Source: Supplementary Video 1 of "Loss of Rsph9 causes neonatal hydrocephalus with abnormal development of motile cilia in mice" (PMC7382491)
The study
The authors made mice lacking Rsph9, a gene for a protein of the radial spoke head in motile cilia, using CRISPR-Cas9. They examine brain development, cerebrospinal fluid flow and the motile cilia of ependymal cells, which line the brain ventricles.

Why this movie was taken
It is the wild-type side-view recording, made for comparison with knockout cilia; other movies show the mutant and top views. The tissue is a live 200 µm vibratome slice including the ventromedial wall of the lateral ventricle from a postnatal day 7 wild-type mouse, kept at room temperature. It is a single greyscale panel, apparently transmitted light, with no fluorescent marker described. It was captured through a 40x objective at 380 frames per second (about 2.6 ms per captured frame) and played at 18 frames per second; many frames in the file are repeats. In-plane drift was corrected by image registration, so the image borders may shift slightly. No clock is printed. Scale bar 5 µm.

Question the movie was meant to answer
How do bundles of ependymal cilia move when seen from the side in a wild-type mouse?

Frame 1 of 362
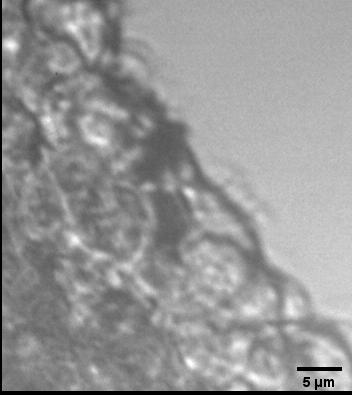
Ependymal cells line the wall of the lateral ventricle, seen here edge-on: their apical membranes form the dark contour facing the clear, fluid-filled space, with rounded, granular cell bodies packed beneath. Mature ependymal cells carry tufts of motile cilia, each driven by dynein motors that slide neighbouring microtubule doublets. In motile 9+2 cilia generally, radial spokes link the central pair to the outer doublets and help decide which dyneins pull, so the cilium bends in a plane, with a fast effective stroke and a recovery stroke that returns it. Beating in a shared direction, the tufts move cerebrospinal fluid along the wall. Rsph9 encodes a spoke-head protein; this wild-type slice, with spokes presumably intact, sets the normal side-view waveform against which the knockout can be judged.

At this instant, two tufts stand out faintly by refraction alone. Near the notch in the wall, thin cilia arch out into the ventricle and curve over; farther along, beyond the dark knob, curled cilia form a hazier fringe close to the cell surface. Their bases and tips cannot be told apart in a single frame, so it shows neither a shared polarity, nor an effective or recovery stroke, nor even beating. The apical border is continuous here, so the epithelium has largely kept its edge, although a rounded clear swelling farther down the wall could be a slicing effect.

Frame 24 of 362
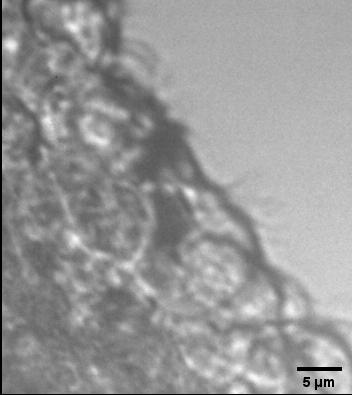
The ependymal cilia are beating, which settles the question left open by the first frame. In the tuft farther from the notch, the curled cilia first unroll into straight, low hairs pointing away from the notch. They then swing upright as fairly straight hairs, pass over to lie close to the wall on the notch side, curl again, and by the end stand out once more as slightly fanned hairs. This repeated swing largely within the viewing plane is what dynein activity alternating between opposite sides of the axoneme would produce, probably coordinated by the central pair and spokes. Passive drift would not make the tuft reverse while the cell surface beneath it stays put.

The two legs differ in shape: the hairs are extended while their tips travel toward the notch and curled close to the surface before they reappear. An extended sweep and a curled return are the usual marks of effective and recovery strokes, so the effective stroke probably points toward the notch. Part of one return is lost where captures seem to be missing.

Cilia by the notch shift less, keeping their arched shape, so the tufts are not moving identically; they may differ in phase, or beat partly out of this plane.

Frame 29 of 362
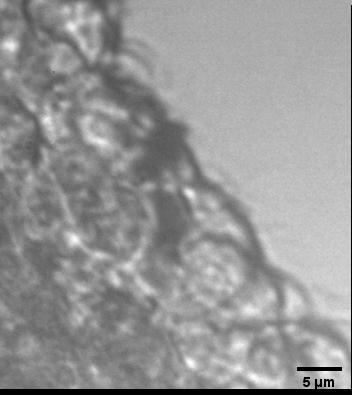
The ependymal cilia farther from the notch swing over toward the notch and end low against the epithelium, which repeats the leg that looks like the effective stroke. The hairs nearest the dark knob stand upright and straight, tilt past the perpendicular within two or three frames, and finish as a faint arc close to the apical border, with their tips on the notch side. The cell surface beneath stays in place, so the axonemes themselves are bending, probably as dyneins on one side of each axoneme take over.

Hairs a few micrometres farther from the notch are still standing out while the first ones tilt over, and follow just afterwards. Their phases are therefore close but not identical, perhaps coupled through the fluid and aligned basal bodies. The last part of the swing coincides with a jump in the cell texture, so a few captures are probably missing and its duration cannot be read directly.

The notch cilia keep their arch and curl only slightly, so their visible amplitude is smaller.

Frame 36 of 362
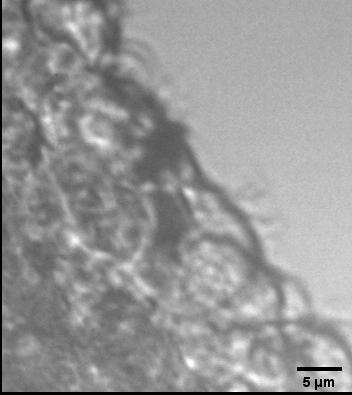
The ependymal cilia farther from the notch make the return leg, bringing their shafts from the notch side back to the side away from it. They first lie as low arcs against the apical border with the tips still toward the notch. The lower part of each cilium then swings out and away while the outer part stays curled back, making hooks and a loop, and by the end shafts project low over the wall, away from the notch, with bent tips. Dynein activity has probably switched to the opposing doublets, so a bend starts near the base and runs toward the tip, with radial spokes helping to time the switch.

Staying low and curled is typical of a recovery stroke in other motile cilia, since it drags back less fluid. That makes the earlier straight swing toward the notch the likely effective stroke, although out-of-plane motion could mimic some of the curl. The return takes about seven frames, close to 20 ms if none is missing, and the movement is smooth throughout.

The notch cilia keep their arch and shift only slightly, so amplitude or viewing angle still differs between tufts.

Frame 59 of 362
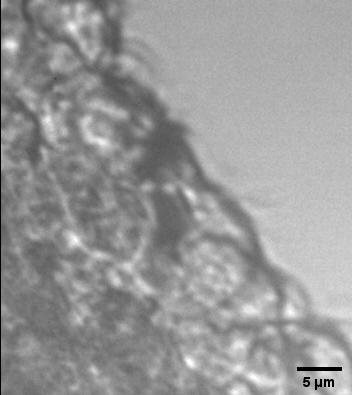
The ependymal cilia farther from the notch complete another full beat and start the next, so the wild-type axonemes keep repeating much the same bending cycle. The low hairs pointing away from the notch unroll their curled tips, swing upright and pass over to lie against the wall on the notch side. They stay there for several frames, curl outward again close to the surface, and return to the side away from the notch. By the end the hairs nearest the dark knob have swung up and are tilting toward the notch, while neighbours farther along still stand out. This return through similar poses suggests that dynein switching reverses reliably, as expected with intact radial spokes, though the movie does not show the spokes themselves.

The hairs are fairly straight on the way toward the notch and curled on the way back, which again favours the first as the effective and the second as the recovery stroke. Fading could also mean the cilia are leaving focus. The notch cilia flex modestly, so that tuft is beating too, probably seen from a less favourable angle.

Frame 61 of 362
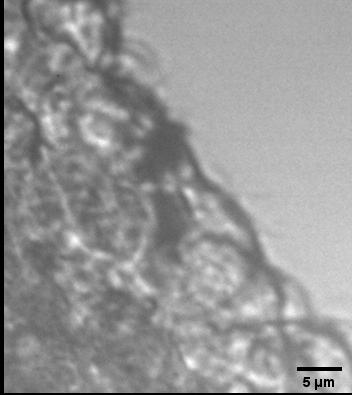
The ependymal cilia farther from the notch finish the sweep toward the notch that they had begun. The hairs nearest the dark knob already lie close to the wall on the notch side, and the last hair still projecting farther along weakens and is nearly lost two frames later, leaving only a slight haze near the cell surface. The cilia nearest the knob therefore go down just ahead of those farther from the notch. The axonemes have probably reached the same end-of-stroke bend as in earlier cycles, just before dynein activity switches to the opposing doublets.

These two frames, about 5 ms, are only the tail of the stroke: the swing had been under way for several frames before, so its whole duration is nearer 20 ms. Some of the fading could also be cilia leaving focus.

The notch cilia keep their arch, again with a smaller visible swing. The small displacement of the cell bodies follows the image registration and is not evidence of cell contraction.

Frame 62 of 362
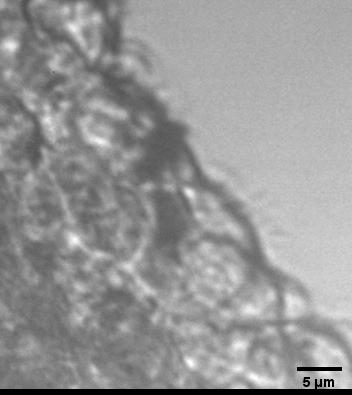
The ependymal cilia farther from the notch are seen at the turn of the beat. Low arcs hug the apical border just beyond the dark knob, and farther along short, faint streaks stand in the ventricle where only a low haze remained one frame earlier. The streaks look detached from the apical border, so they are probably the outer parts of hairs whose bases are out of focus. The arcs resemble the curled shape that came before the return in an earlier cycle, so the tuft is probably starting its recovery, with dyneins on the opposing doublets taking over, but one step does not show the direction of travel.

The notch cilia keep their arch, so their visible swing remains small.

The granular interior of the cells and some deep cell outlines also change at once, together with the image border. Cytoplasm would hardly rearrange in 2.6 ms, so a gap in capture is likely. Such jumps have come every 11 or 12 frames, and the cilia also skip ahead at them, so this step cannot time the stroke.

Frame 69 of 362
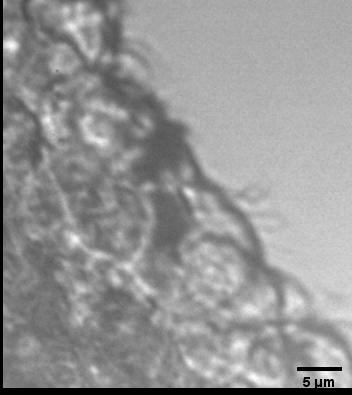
The ependymal cilia farther from the notch carry out the recovery stroke, which supports reading the low arcs of the previous note as its beginning. The arcs, with their tips toward the notch, open into hooks: the lower shafts swing out along the wall away from the notch while the outer parts still curl back. By the end distinct, fanned hairs reach into the ventricle, pointing away from the notch, with shaft and curled outer part crossing into a loop. Such curled tips suggest the bend is still travelling outward after the bases have swung across, as expected when dyneins on the opposing doublets take over from base to tip. The crossing could be one cilium curled back on itself or neighbours that are close in phase but not locked together.

This return runs through seven frames without a jump, close to 20 ms. The preceding swing toward the notch took about as long, so the recovery stroke is not clearly slower here; it differs mainly in shape.

The notch cilia shift a little, so they are moving too. The gradual change in granular texture deep in the cells is more likely focus drift than cytoplasmic movement.

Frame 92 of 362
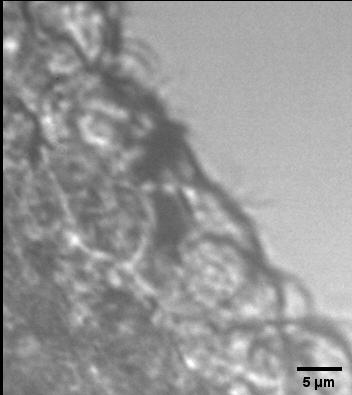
The ependymal cilia farther from the notch complete another beat and begin the next, so the axonemes are still bending and reversing reliably. The looped hairs pointing away from the notch swing up and over and come to lie against the apical border on the notch side. They then curl outward close to the wall, return to the side away from the notch, and stand out straighter and without the obvious loop. The hairs nearest the dark knob then swing upright and fade first; at the end one thin hair a little farther along still reaches into the ventricle. Neighbouring cilia are therefore close in phase but not identical, probably coupled mainly through the fluid, though some may simply have left focus.

The swing toward the notch and the return span a similar number of frames, so the likely effective-stroke direction, toward the notch, rests on its straighter shape and on the low, curled return rather than on speed.

The notch cilia blur, then sharpen into nested arches, consistent with modest flexing. The cell bodies beneath show no clear rearrangement.

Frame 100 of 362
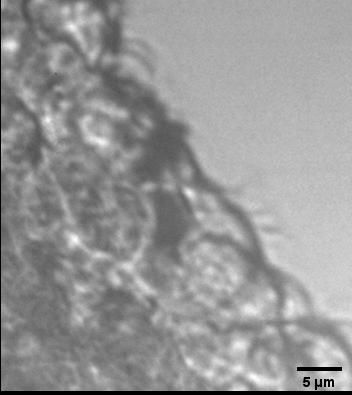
The ependymal cilia farther from the notch finish their sweep toward the notch and then reappear on the other side, so the wild-type beat has passed another reversal. The hairs nearest the dark knob lie down on the notch side first, and the last hair reaching into the ventricle follows until only a faint, low fringe lies along the apical border. Curled hairs then lift off the wall, and soon several separate hairs project away from the notch. Dyneins on the opposing doublets have probably taken over, driving the recovery stroke.

The hairs farther from the notch are already straight and extended when those nearest the knob are still curled. The stretches are therefore slightly offset in phase, by one or two frames, which could belong to a metachronal wave, although a few captures are probably missing at the turn and no travelling wave can be followed.

The notch cilia keep their nested arches, again with a small visible swing. The cell bodies do not visibly rearrange.

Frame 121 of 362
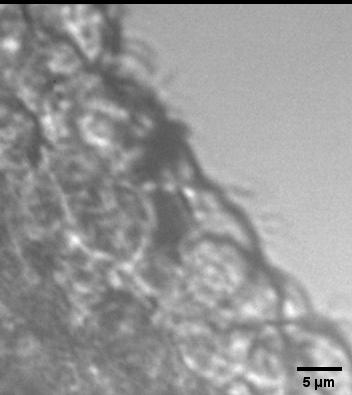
The ependymal cilia farther from the notch go through another complete beat and reach the end of the next recovery stroke, so the wild-type axonemes keep reversing. The hairs projecting away from the notch swing upright, then over, and lie as a low streak hugging the apical border on the notch side. They curl outward close to the wall and return, and by the end separate hairs again tilt low over the surface, away from the notch. The more distant ones curve into a narrow loop, while the nearer hair is straighter. Neighbours therefore share the cycle but differ in bend shape or phase, which suggests loose, probably fluid-mediated coupling rather than a rigid link.

Faint hairs between the notch and the dark knob become visible too, so ciliated surface probably continues between the two tufts. The notch cilia flex slightly within their nested arches. Texture beside the notch changes and returns, more likely a focus wobble than cytoplasmic movement, and this could also exaggerate the fading of cilia.

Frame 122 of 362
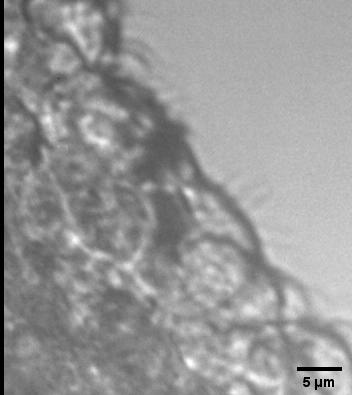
The ependymal cilia farther from the notch now stand upright, so this tuft has moved on to the next part of its beat. The hairs that were tilted low over the wall, away from the notch, are now faint, straighter and fanned out into the ventricle. Since the low tilt came at the end of a curled return, the tuft has probably begun the next effective stroke, with dyneins on the opposite doublets swinging the extended axonemes toward the notch.

The image border and the fine texture deep in the cells change at the same moment, much as at frame 62. Cytoplasm would hardly rearrange that fast, so a few captures are probably missing, and this step should not be used to time dynein switching or the stroke.

The notch cilia keep their nested arches with little change, and the main cell outlines stay in place, giving no sign that the epithelium itself moved.

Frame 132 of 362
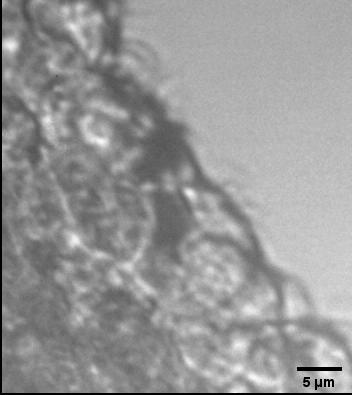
The ependymal cilia farther from the notch complete the sweep toward the notch, so the upright pose of the previous note was the middle of the effective stroke. The fanned hairs stay out for two or three frames, then tilt over and drop to a faint streak along the wall on the notch side. They stay low for about five frames, some 13 ms, and end as short, curved streaks lifting off the apical border, where the recovery is starting. Dyneins on the opposing doublets have probably just taken over. The low phase is a sizeable part of the beat, but the start of this sweep was not recorded, so the two strokes cannot be compared for speed here.

The notch cilia show wide nested arches while the other tuft is down, but similar arches also appear with that tuft extended, so no fixed phase relation can be read. The rounded patch beside the notch loses definition gradually, more likely from focus drift than from any change in the cell.

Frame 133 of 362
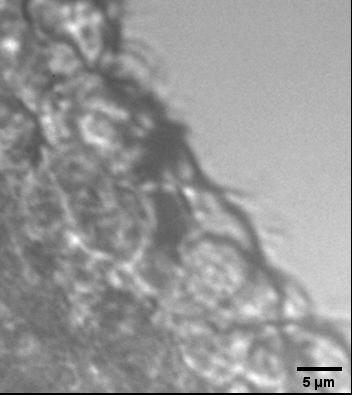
The ependymal cilia farther from the notch now project into the ventricle as straight, low-angled hairs pointing away from the notch, where one frame earlier they were short, curved streaks close to the apical border. The clearest, a hair or small bundle just beyond the dark knob, runs unbroken from the apical border for about 4 µm, so its base is in focus, as it often was not before. Fainter streaks lie farther along the wall at a similar tilt, which fits shared beat orientation. In earlier cycles the sweep ended on the notch side and the curled return ended in this low pose, so the tuft is probably near the end of its recovery stroke, with the basal bend relaxed and the bend run out along the shaft.

The image border and the texture deep in the cells jump together again, as at frames 62 and 122, so a few captures are probably missing, along with most of this return, and the step cannot time the stroke. The notch cilia keep their nested arches, somewhat blurred, with no clear swing.

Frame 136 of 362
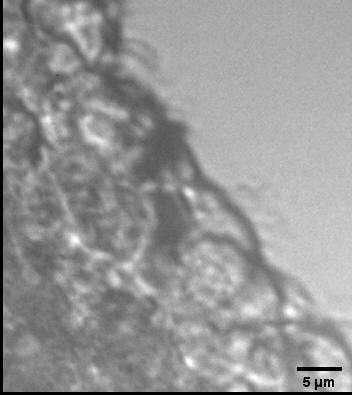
The ependymal cilia farther from the notch end their recovery stroke and begin to turn. The dark hair just beyond the knob holds its low angle away from the notch for two frames, then separates into neighbouring hairs. By the end these are fainter, wavy and slightly higher in the ventricle, with hooked outer parts. Such hooked tips above an already extended shaft fit the last of the recovery bend running off toward the tip, as in the earlier return, just as dyneins on the opposite doublets begin to lift the shafts.

The dark streak was therefore probably several cilia overlapping at similar phase, which fanned apart as small differences in phase or bend shape showed. Their bases are no longer clearly traceable to the apical border, so some have probably tilted out of focus.

The notch cilia keep their nested arches, slightly crisper, with little visible swing. The cell bodies stay in place, so the movement belongs to the axonemes.

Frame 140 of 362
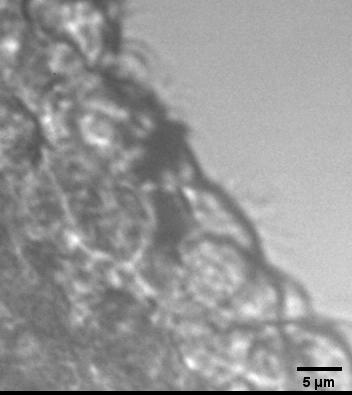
The ependymal cilia farther from the notch start the next effective stroke, swinging from their low pose away from the notch to nearly upright. Their hooked outer parts unbend over two or three frames, leaving straighter, separate hairs fanned out into the ventricle, and those nearest the dark knob are steepest and faintest at the end. This is expected if the recovery bend has run off the tip and dyneins on the opposite doublets now swing the extended axonemes toward the notch. Some of the fading could be loss of focus.

Farther down the wall, oblique streaks cross a rounded, clear outline and then merge with its edge as one darker, curved line. The outline itself stays where it is, so it is probably an apical membrane bulge with one or more beating cilia passing over it.

The notch cilia curl slightly closer to the wall, a small swing with no readable relation to the other tuft. The cell bodies do not visibly rearrange.

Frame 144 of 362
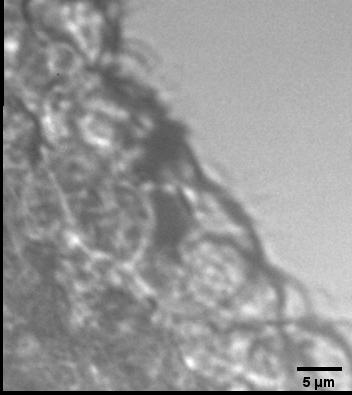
The ependymal cilia farther from the notch carry their effective stroke to its end. The hairs nearest the dark knob pass the upright position over about three frames and come to lie close to the wall on the notch side, where they form a low haze with a thin edge along the apical border. One hair farther from the notch still projects as a faint streak, so it trails its neighbours slightly. Dyneins on one side of each axoneme are probably at the end of their active phase here, though some fading could be cilia tilting out of focus.

The notch cilia open their nested arches and reach slightly farther out as the other tuft goes down. Similar opening also occurs with the other tuft extended, so this is not evidence for a steady phase offset.

The rounded outline farther down the wall stays in place while a dark streak moves outward over it. That supports a membrane bulge with cilia beating over it.

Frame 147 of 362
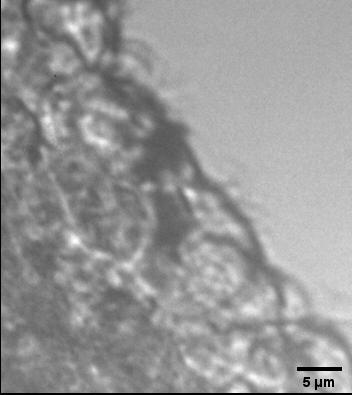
The ependymal cilia farther from the notch pass the reversal at the end of their sweep and start the next recovery stroke. The low haze on the notch side and the last projecting streak are almost gone one frame later. Curled hairs then lift just above the apical border, and short shafts appear close to the wall, pointing away from the notch, while the outer parts still arch back. That is the shape expected if dyneins on the opposing doublets have started a new bend near the base. The hairs are still short and their bases unclear, so the shape is better supported than the exact timing.

Faint streaks also emerge between the notch and the knob, supporting cilia along that stretch. The notch cilia draw slightly closer to the wall and blur. However, the rounded patch beside the notch changes abruptly in the first step, so a few captures are probably missing and this reversal cannot be timed. The rounded outline farther down again stays in place, favouring a membrane bulge.

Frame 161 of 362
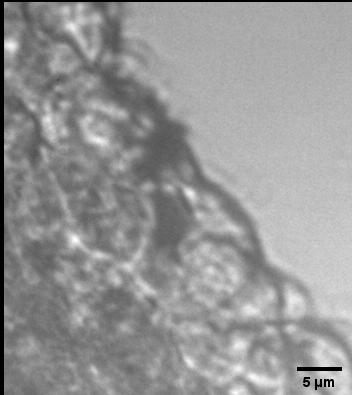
The ependymal cilia farther from the notch complete the recovery stroke begun in the last note, then sweep toward the notch again, so another cycle of dynein switching has run through. Short shafts lengthen into distinct hairs projecting away from the notch on two stretches of wall beyond the dark knob, with curved, partly crossing outer parts. They next swing upright and over, first leaving a low streak hugging the wall on the notch side, just beyond the knob, then little more than a faint line there. Both stretches extend and fold within a frame or two of each other, which suggests close phase, probably through fluid coupling. A few captures are probably missing between the extended pose and the upswing, so this cycle does not show whether the effective stroke is faster.

The notch cilia keep their nested arches with only slight flexing, and no clear phase offset can be read here. The curved line farther down bounds a rounded, clear area and stays put through the whole beat, while a dark streak passes across it; this supports an apical membrane bulge with cilia moving over it.

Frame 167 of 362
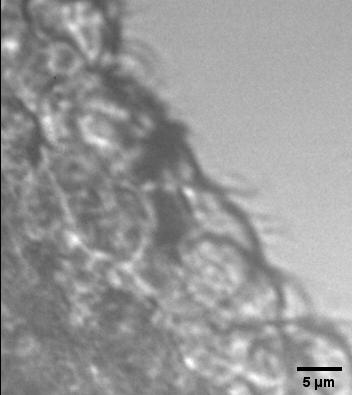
The ependymal cilia farther from the notch pass the low reversal and carry out another recovery stroke, so the wild-type axonemes restart the cycle after each sweep. The tuft stays almost flat against the apical border on the notch side for about two frames. Low arcs then form just beyond the dark knob, short shafts darken beneath them, and finally straight, low-angled hairs project away from the notch on both stretches of wall. The two stretches again emerge nearly together, which supports close phase. Dyneins on the opposing doublets probably bend the base across first, with the outer part following.

The notch cilia show their nested arches more crisply and reach slightly farther out. In the last step, however, the rounded patch beside them becomes a ring and the image border jumps, so a few captures are probably missing. The membrane bulge farther down is crossed by oblique streaks in that step, probably cilia swinging over it, while its outline remains.

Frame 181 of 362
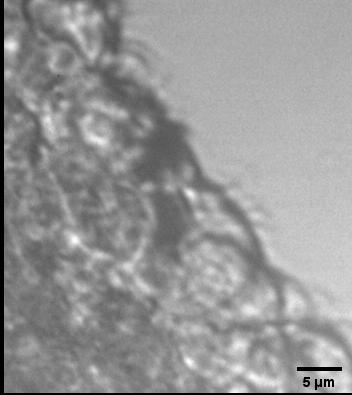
The ependymal cilia farther from the notch go through an effective stroke and begin the next recovery, so this tuft passes through most of a cycle. The straight, low-angled hairs pointing away from the notch first separate. Those nearest the dark knob keep hooked outer parts for a few frames, then straighten, swing upright and pass over to lie against the wall on the notch side, followed by their neighbours. Hooked tips that outlast the straight shafts support a recovery bend that runs from base to tip before dyneins on the opposite doublets start the next sweep. By the end, short, curled hairs lift from both stretches of wall, just after the low reversal, though a few captures are probably missing there.

The upswing takes about six frames, some 15 ms, which is not clearly faster than the earlier returns.

The notch cilia keep their nested arches and flex only slightly. The rounded outline farther down the wall is unchanged once the streaks have passed, as expected of a membrane bulge under beating cilia. The ring beside the notch blurs and returns, consistent with focus wobble rather than cytoplasmic change.

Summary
Ependymal cells drive cerebrospinal fluid along the ventricle wall with tufts of motile cilia. In 9+2 cilia generally, dyneins slide the outer doublets and radial spokes help switch which side pulls. Here the wild-type cilia beyond the dark knob swung repeatedly between two sides: low over the wall pointing away from the notch (for example frames 5, 37, 102 and 134), and folded against the wall on the notch side (frames 13, 45, 96, 128 and 144). They folded eleven times in frames 1–181, about 10 s of playback; frames 182–362 replay the same sequence. The cilia by the notch flexed far less visibly. The cell bodies did not visibly rearrange, so the movement belongs to the axonemes. Every 11 or 12 frames the cells and cilia jump together, so about four captures are probably missing each time. Allowing for that, one beat lasts about 23 captures, or 60 ms, roughly 15–18 beats per second. This is an estimate; other work reports about 11 per second in mouse lateral ventricle slices at room temperature (PMC2791093) and 28 in rat at 30 °C (PMC3555703).

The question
The movie answers it well for one tuft. Seen from the side, wild-type ependymal cilia beat back and forth largely in the viewing plane. Fairly straight hairs swing upright and over toward the notch (frames 6–13, 87–96, 136–144). They then curl close to the wall, and a bend runs from base to tip as the shafts return to the side away from the notch (frames 29–37, 62–69). An extended sweep and a low, curled return are what effective and recovery strokes look like, so the effective stroke probably points toward the notch. Each leg takes some 6–10 frames, about 15–25 ms, so the effective stroke was not clearly faster. Bases often leave focus, so the full waveform is uncertain. Fluid flow and spokes are not visible, and the knockout comparison needs the other movies.

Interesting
1. The cilia nearest the knob often went down slightly before those farther from the notch (frames 59–61, 92–96), by a frame or two. This could belong to a metachronal wave or to differences in focus. The notch tuft showed no consistent phase relation to the farther tuft. Confidence in the small lag is moderate, low for a wave. Gap-free recordings of several tufts, with tracer beads for flow, would test it.

2. Neighbouring cilia moved nearly together, yet fanned, crossed or looped (frames 37, 69, 121). Loops may be single cilia whose tips still curl back during recovery. I am fairly sure of the near-synchrony, much less of its cause. Raising fluid viscosity and tracing single cilia would test fluid coupling; labelling basal bodies would test alignment.

3. A rounded, clear apical outline farther down the wall stayed put while dark streaks swept over it in most beats (frames 36–40, 133–144, 167–171). It is probably a membrane bulge, from normal cell shape or slicing damage, with cilia beating over it. Confidence is good for a fixed outline, low for its cause. Membrane and viability dyes with a focus series, compared with gently dissected whole mounts, would help.

